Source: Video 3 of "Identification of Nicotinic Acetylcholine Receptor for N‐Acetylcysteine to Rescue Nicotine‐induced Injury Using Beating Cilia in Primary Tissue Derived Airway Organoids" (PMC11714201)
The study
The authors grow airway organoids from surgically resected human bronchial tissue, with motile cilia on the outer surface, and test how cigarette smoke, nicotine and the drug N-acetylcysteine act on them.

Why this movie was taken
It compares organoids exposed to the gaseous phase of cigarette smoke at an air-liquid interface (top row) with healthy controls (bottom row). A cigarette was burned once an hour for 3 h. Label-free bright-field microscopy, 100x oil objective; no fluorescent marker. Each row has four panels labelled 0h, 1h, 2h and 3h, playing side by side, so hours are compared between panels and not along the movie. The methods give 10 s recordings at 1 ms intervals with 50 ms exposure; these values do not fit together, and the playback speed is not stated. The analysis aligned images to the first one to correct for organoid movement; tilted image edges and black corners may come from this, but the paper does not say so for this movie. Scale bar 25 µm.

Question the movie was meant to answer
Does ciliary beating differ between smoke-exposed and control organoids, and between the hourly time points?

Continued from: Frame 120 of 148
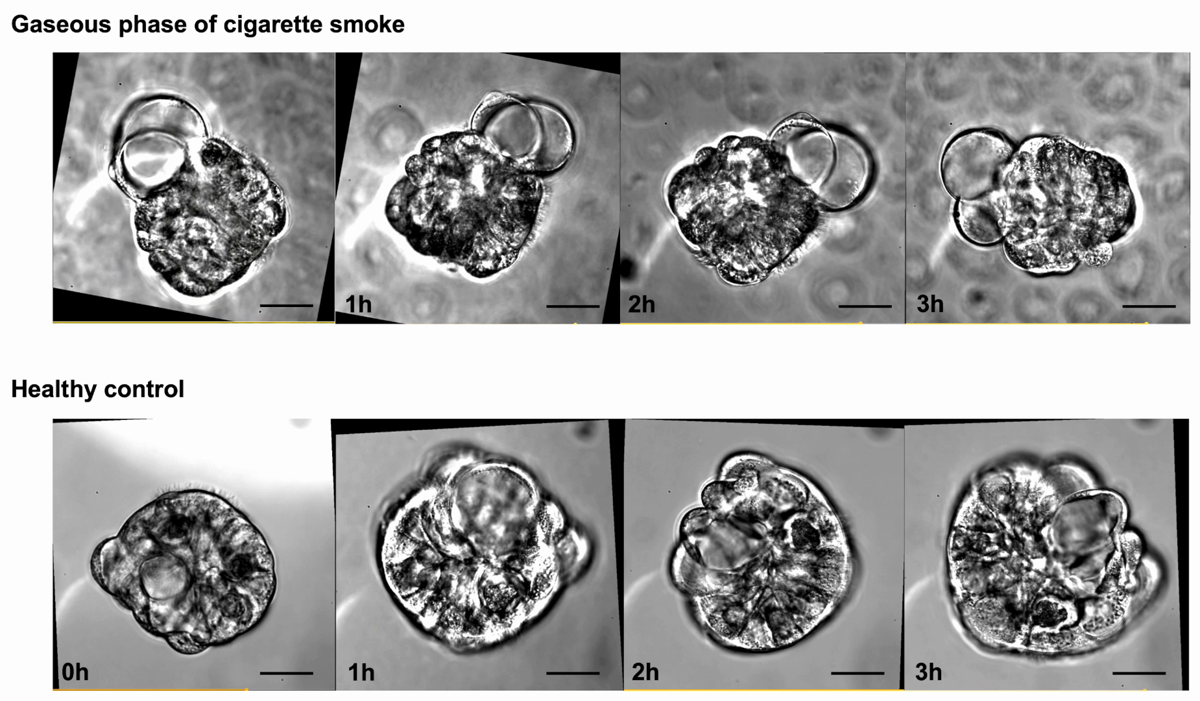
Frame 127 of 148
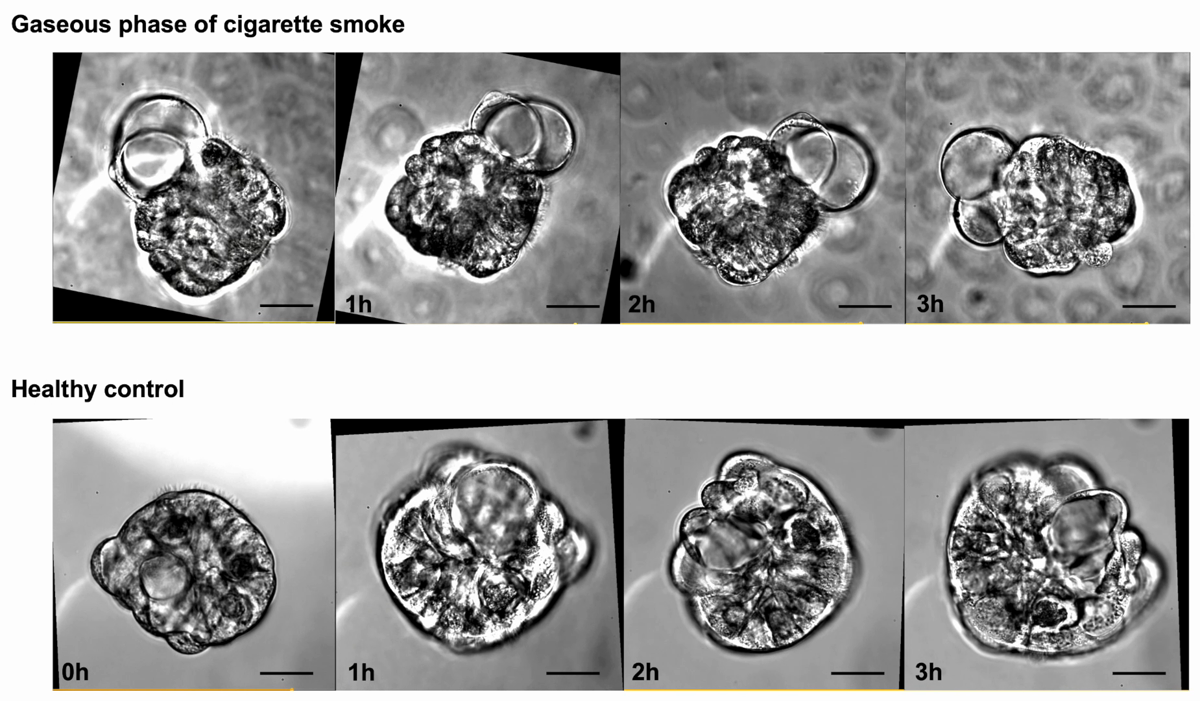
Cilia keep beating on the organoids at 0h, 1h and 2h of smoke and on all controls over these seven frames. Their ciliated zones change several times more than the cells beneath, which is the signature of bending cilia on a fixed epithelium rather than flicker or drift. The tuft at 3h of smoke changes no more than its own cell bodies, so it remains still.

The 0h and 1h organoids of the smoke series turn a little further, by about half to three quarters of a degree, to roughly eleven degrees if border tilt records the movement correction. The 0h organoid is therefore still moving and its recording has not ended. This fits ciliary thrust but does not exclude weak flow.

The 0h control has now turned nearly three degrees with beating cilia along its upper margin, less than the 0h and 1h smoke-series organoids but more than the 2h smoke-exposed one, which has not turned at all. Since all of these organoids beat, how far each turns probably depends on the arrangement of cilia or on contact with a surface.

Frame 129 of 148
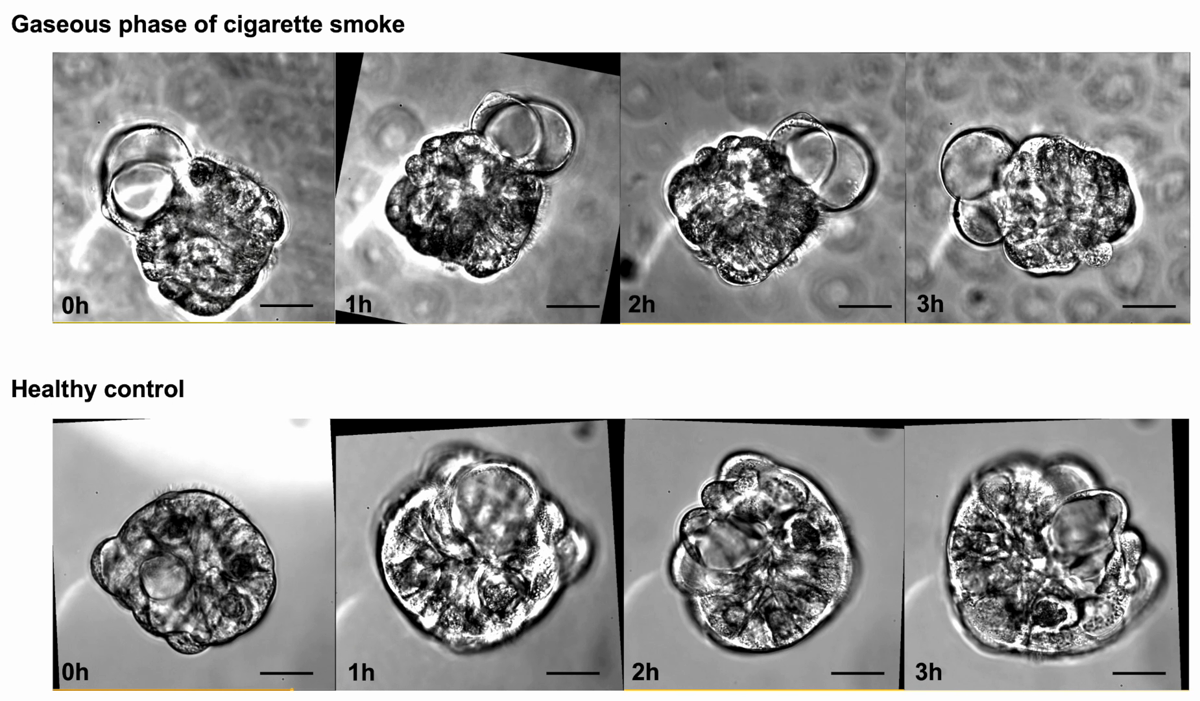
The 0h organoid of the smoke series, recorded before exposure, did not swing round in these two frames. The movement correction has probably lapsed again, exposing how far the organoid has travelled. Its cells, protrusions and the camera specks all turn anticlockwise together by between eleven and twelve degrees, the same angle as the border tilt just lost. Its pose is also not the aligned starting pose, which argues against the recording simply restarting.

The comparable step at frames 100 to 101 gave about nine degrees, so the organoid has probably turned two to three degrees further since then, in the same direction. It has also shifted by about nine micrometres. Uneven ciliary thrust could produce both movements, but drift in the medium could too.

Its flank keeps its ciliary fringe, and the epithelium is not deformed. The 1h and 2h smoke-exposed fringes and the control patches go on beating over still cells, while the 3h tuft stays motionless.

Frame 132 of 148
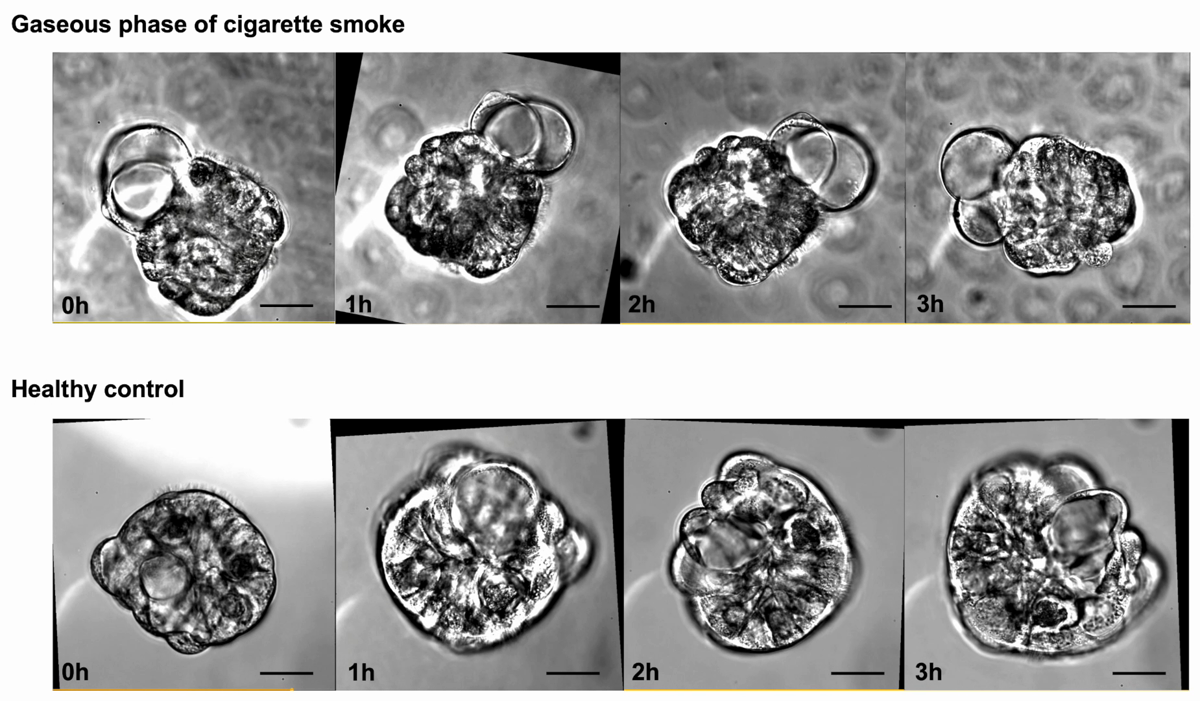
Cilia are beating on the 1h and 2h smoke-exposed organoids and on the controls over these three frames. At 1h, both the fringe beside the clear protrusions and a small tuft on the lower margin change several times more than the cells beneath, and at 2h the flank does the same over an epithelium that is completely still. Dynein-driven bending explains motion confined to the fringe; flicker would affect the cells as well. At 3h the tuft stays frozen.

The pre-exposure (0h) organoid of the smoke series keeps its uncorrected pose, rotated and shifted. No new image of it appears in this stretch, so neither its stillness nor that of its cilia reflects the living organoid. This does not alter the estimate of between eleven and twelve degrees of rotation.

Cilia therefore persist and beat after one and two hours of smoke, with their frequency still uncalibrated.

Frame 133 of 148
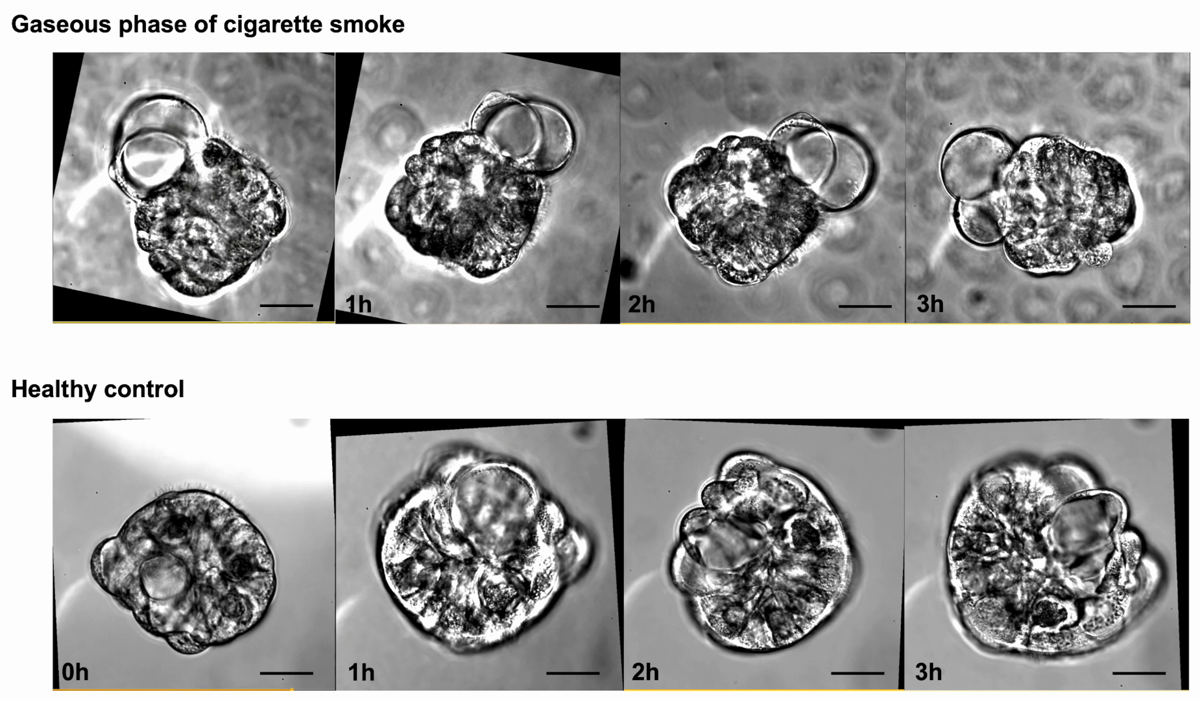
The pre-exposure (0h) organoid of the smoke series did not swing back in one frame. Its cells, clear protrusions, background and camera specks all turn clockwise together by about twelve degrees as the slanted borders return, so the movement correction has probably resumed.

The step gives a further estimate of how far the organoid has turned anticlockwise: about nine degrees near frame 100, between eleven and twelve at frame 129 and twelve now. The last difference is small, but the series fits slow, one-way rotation, from uneven ciliary thrust or drift.

Cilia still line its flank, looking slightly different in texture, though realigning the image could cause that. At 1h of smoke and on the controls the ciliated zones change over steadier cells, so beating continues there. The 2h panel repeats its image and says nothing here, and at 3h the tuft shows no movement.

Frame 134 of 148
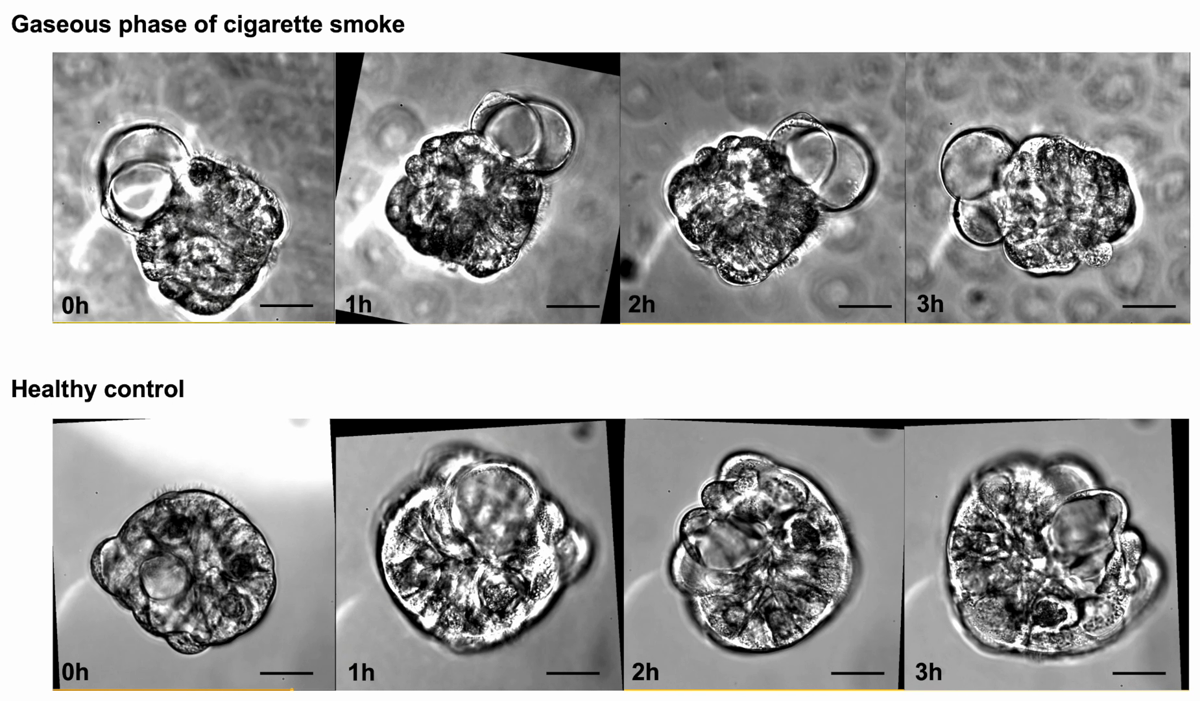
The pre-exposure (0h) organoid of the smoke series did not spin in this one frame. Its cells, clear protrusions, background and camera specks all turn anticlockwise together by about twelve degrees as the slanted borders become square, so the movement correction has probably dropped out again. The resumption I noted at frame 133 was therefore only brief.

The step matches the twelve degrees of frame 133, so it confirms that measurement without adding clear evidence of further turning. The cell mass is also displaced by about nine micrometres, as before. Uneven ciliary thrust or drift could have carried the organoid there. Lapses may be more frequent now because the organoid has strayed far from its reference pose, but that is a guess.

Cilia still fringe its flank and the epithelium keeps its shape. The 1h and 2h smoke-exposed fringes and the control patches take up new patterns over still cells within this single frame, as beating cilia do, whereas the 3h tuft is unchanged.

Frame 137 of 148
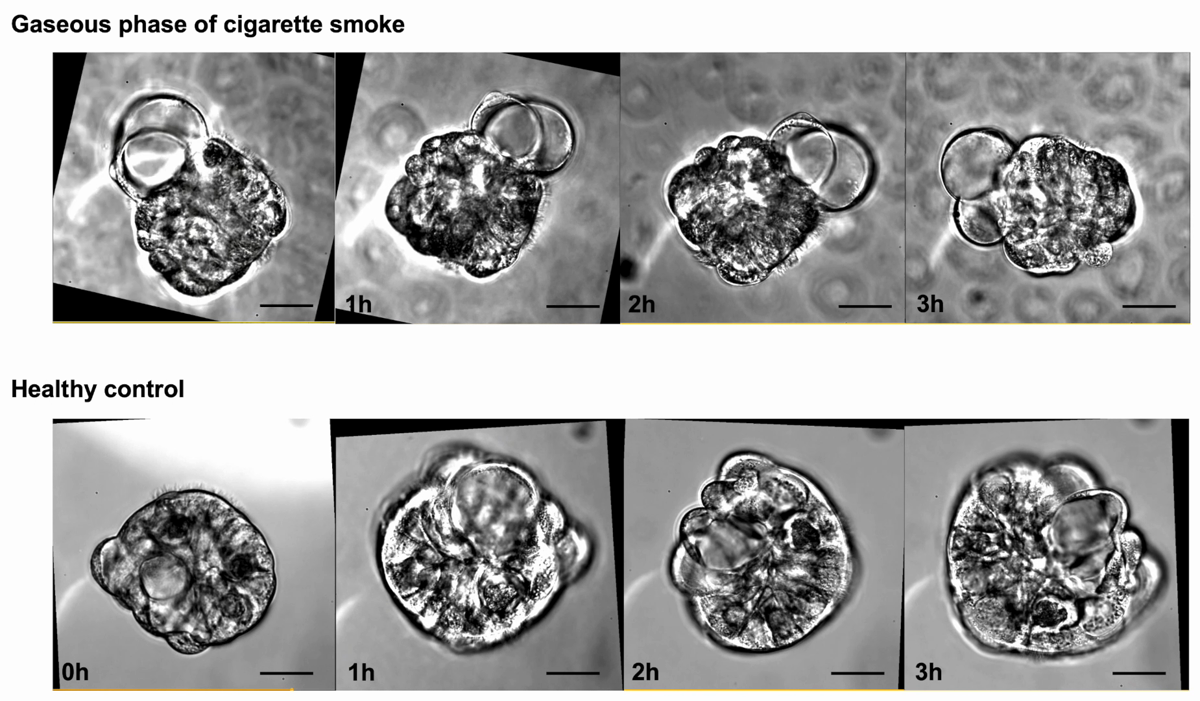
The pre-exposure (0h) organoid of the smoke series probably kept drifting round too slowly to see here, and its apparent swing is the movement correction returning. Cells, clear protrusions and camera specks hold one uncorrected pose at first, then turn clockwise together by about thirteen degrees in the last frame as the slanted borders reappear.

With about nine degrees near frame 100 and thirteen now, the organoid has averaged roughly a tenth of a degree per frame anticlockwise. The uncorrected stretch repeats a single image, so its stillness does not show that the cilia stopped. Slow, one-way rotation against viscous drag fits uneven ciliary thrust, but a steady weak current would look the same.

Its flank keeps its ciliary fringe, and the epithelium moves without deforming. At 1h and 2h of smoke the fringes keep beating over still cells, and so do the ciliated patches of the 2h and 3h controls. The 3h smoke-exposed tuft remains motionless.

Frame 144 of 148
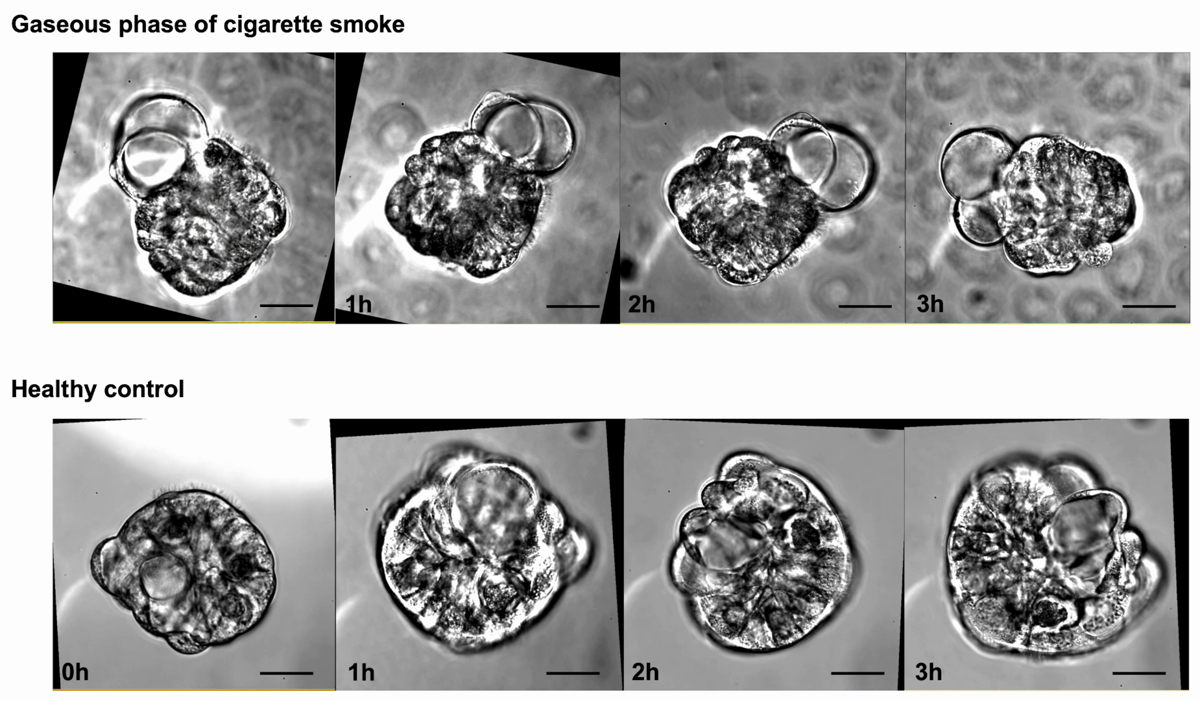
Beating continues wherever it was seen before. At 0h, 1h and 2h of the smoke series and on the controls the ciliated zones change several times more than the cells beneath. Along the 2h smoke-exposed flank the fringe passes through different stroke postures while its epithelium stays fixed; focus loss would have softened the cells too. At 3h of smoke the tuft shows no movement beyond that of its cell bodies.

The pre-exposure (0h) organoid keeps turning: its border tilt grows by nearly one degree, to about fourteen, so its recording is still running. The 1h organoid gains less, reaching about twelve. The correction holds throughout, which weakens my frame 134 guess that lapses become more frequent as the organoid strays.

The 0h control has turned only about three degrees over its whole recording despite vigorous cilia along its upper margin. An unexposed organoid with beating cilia can thus turn little, probably through balanced thrust or contact with a surface.

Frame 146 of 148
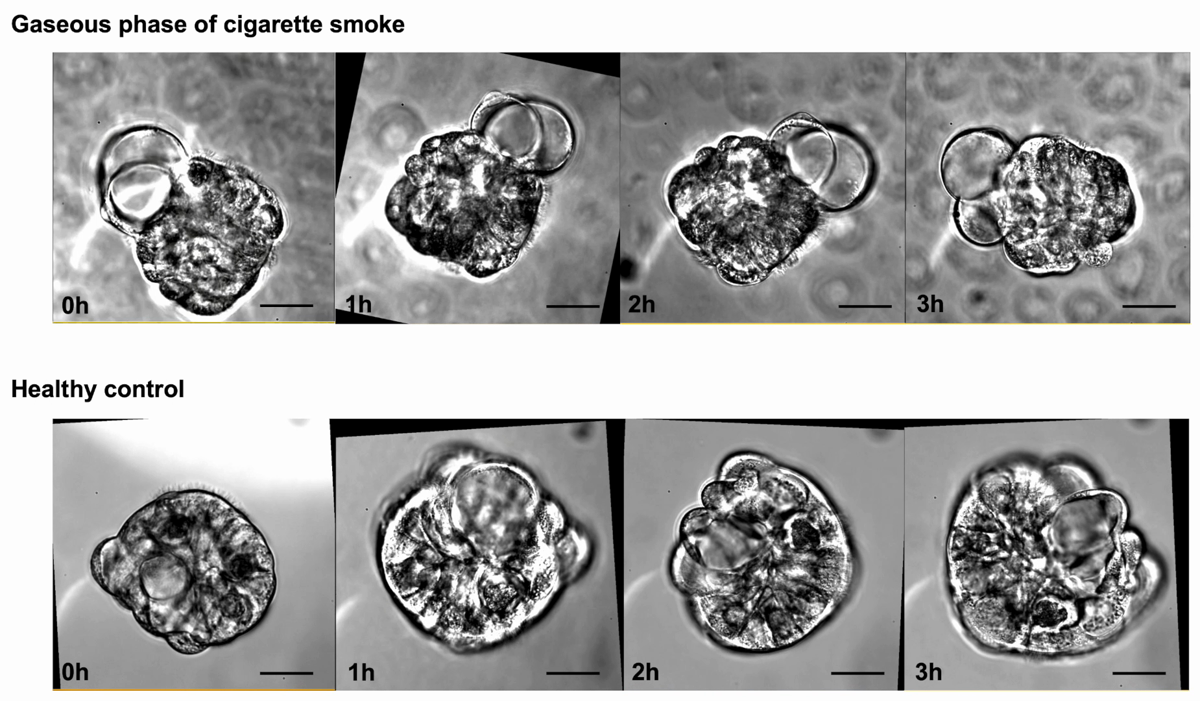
The pre-exposure (0h) organoid of the smoke series probably did not swing round here. It holds its pose until the last frame, when cells, clear protrusions and camera specks all turn anticlockwise together by about fourteen degrees as the slanted borders become square, so the movement correction has lapsed again.

The step matches the border tilt just lost and is about one degree more than at frame 137, in keeping with continued slow turning. The cell mass is again displaced by about nine micrometres. Uneven ciliary thrust could have carried it there, or a weak current. This new lapse undercuts my frame 144 remark that the correction holds throughout.

Cilia still stand along its flank and in the lower notch, and the epithelium is not deformed. The 1h and 2h smoke-exposed fringes and the 0h and 3h controls go on beating over still cells. The 3h smoke-exposed tuft stays motionless. The 1h control no longer receives new images, so its stillness says nothing about its cilia.

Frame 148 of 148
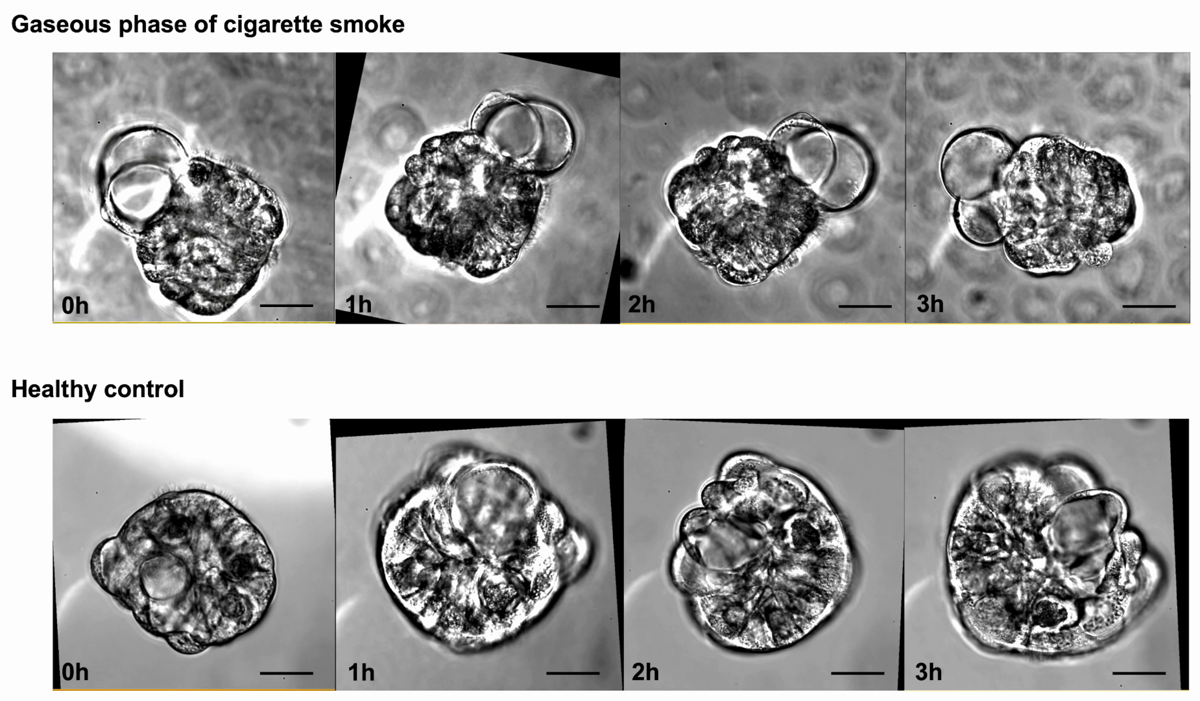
The cilia of the 1h and 2h smoke-exposed organoids are still beating in these last frames. Their fringes change about seven and about twenty times as strongly as the cells beneath, and the 0h and 3h controls show the same pattern. The tuft at 3h of smoke is still there and has not moved. Within this series, then, the visible cilia beat before exposure and after one and two hours, and stand immotile after three.

The pre-exposure (0h) organoid stays in its uncorrected pose, about fourteen degrees from its start. The 1h organoid has reached about twelve, if border tilt records rotation, so one hour of smoke gas did not abolish slow turning. The 2h organoid never turned although its cilia beat, so rotation alone is a poor measure of ciliary health; its absence at 3h adds little to the frozen tuft.

No cells were visibly shed within the recordings. The frozen cilia at 3h suggest a failure of their motors, energy supply or control, but one organoid seen from one side cannot show whether every cilium has stopped, and absolute beat frequency needs a known frame rate.

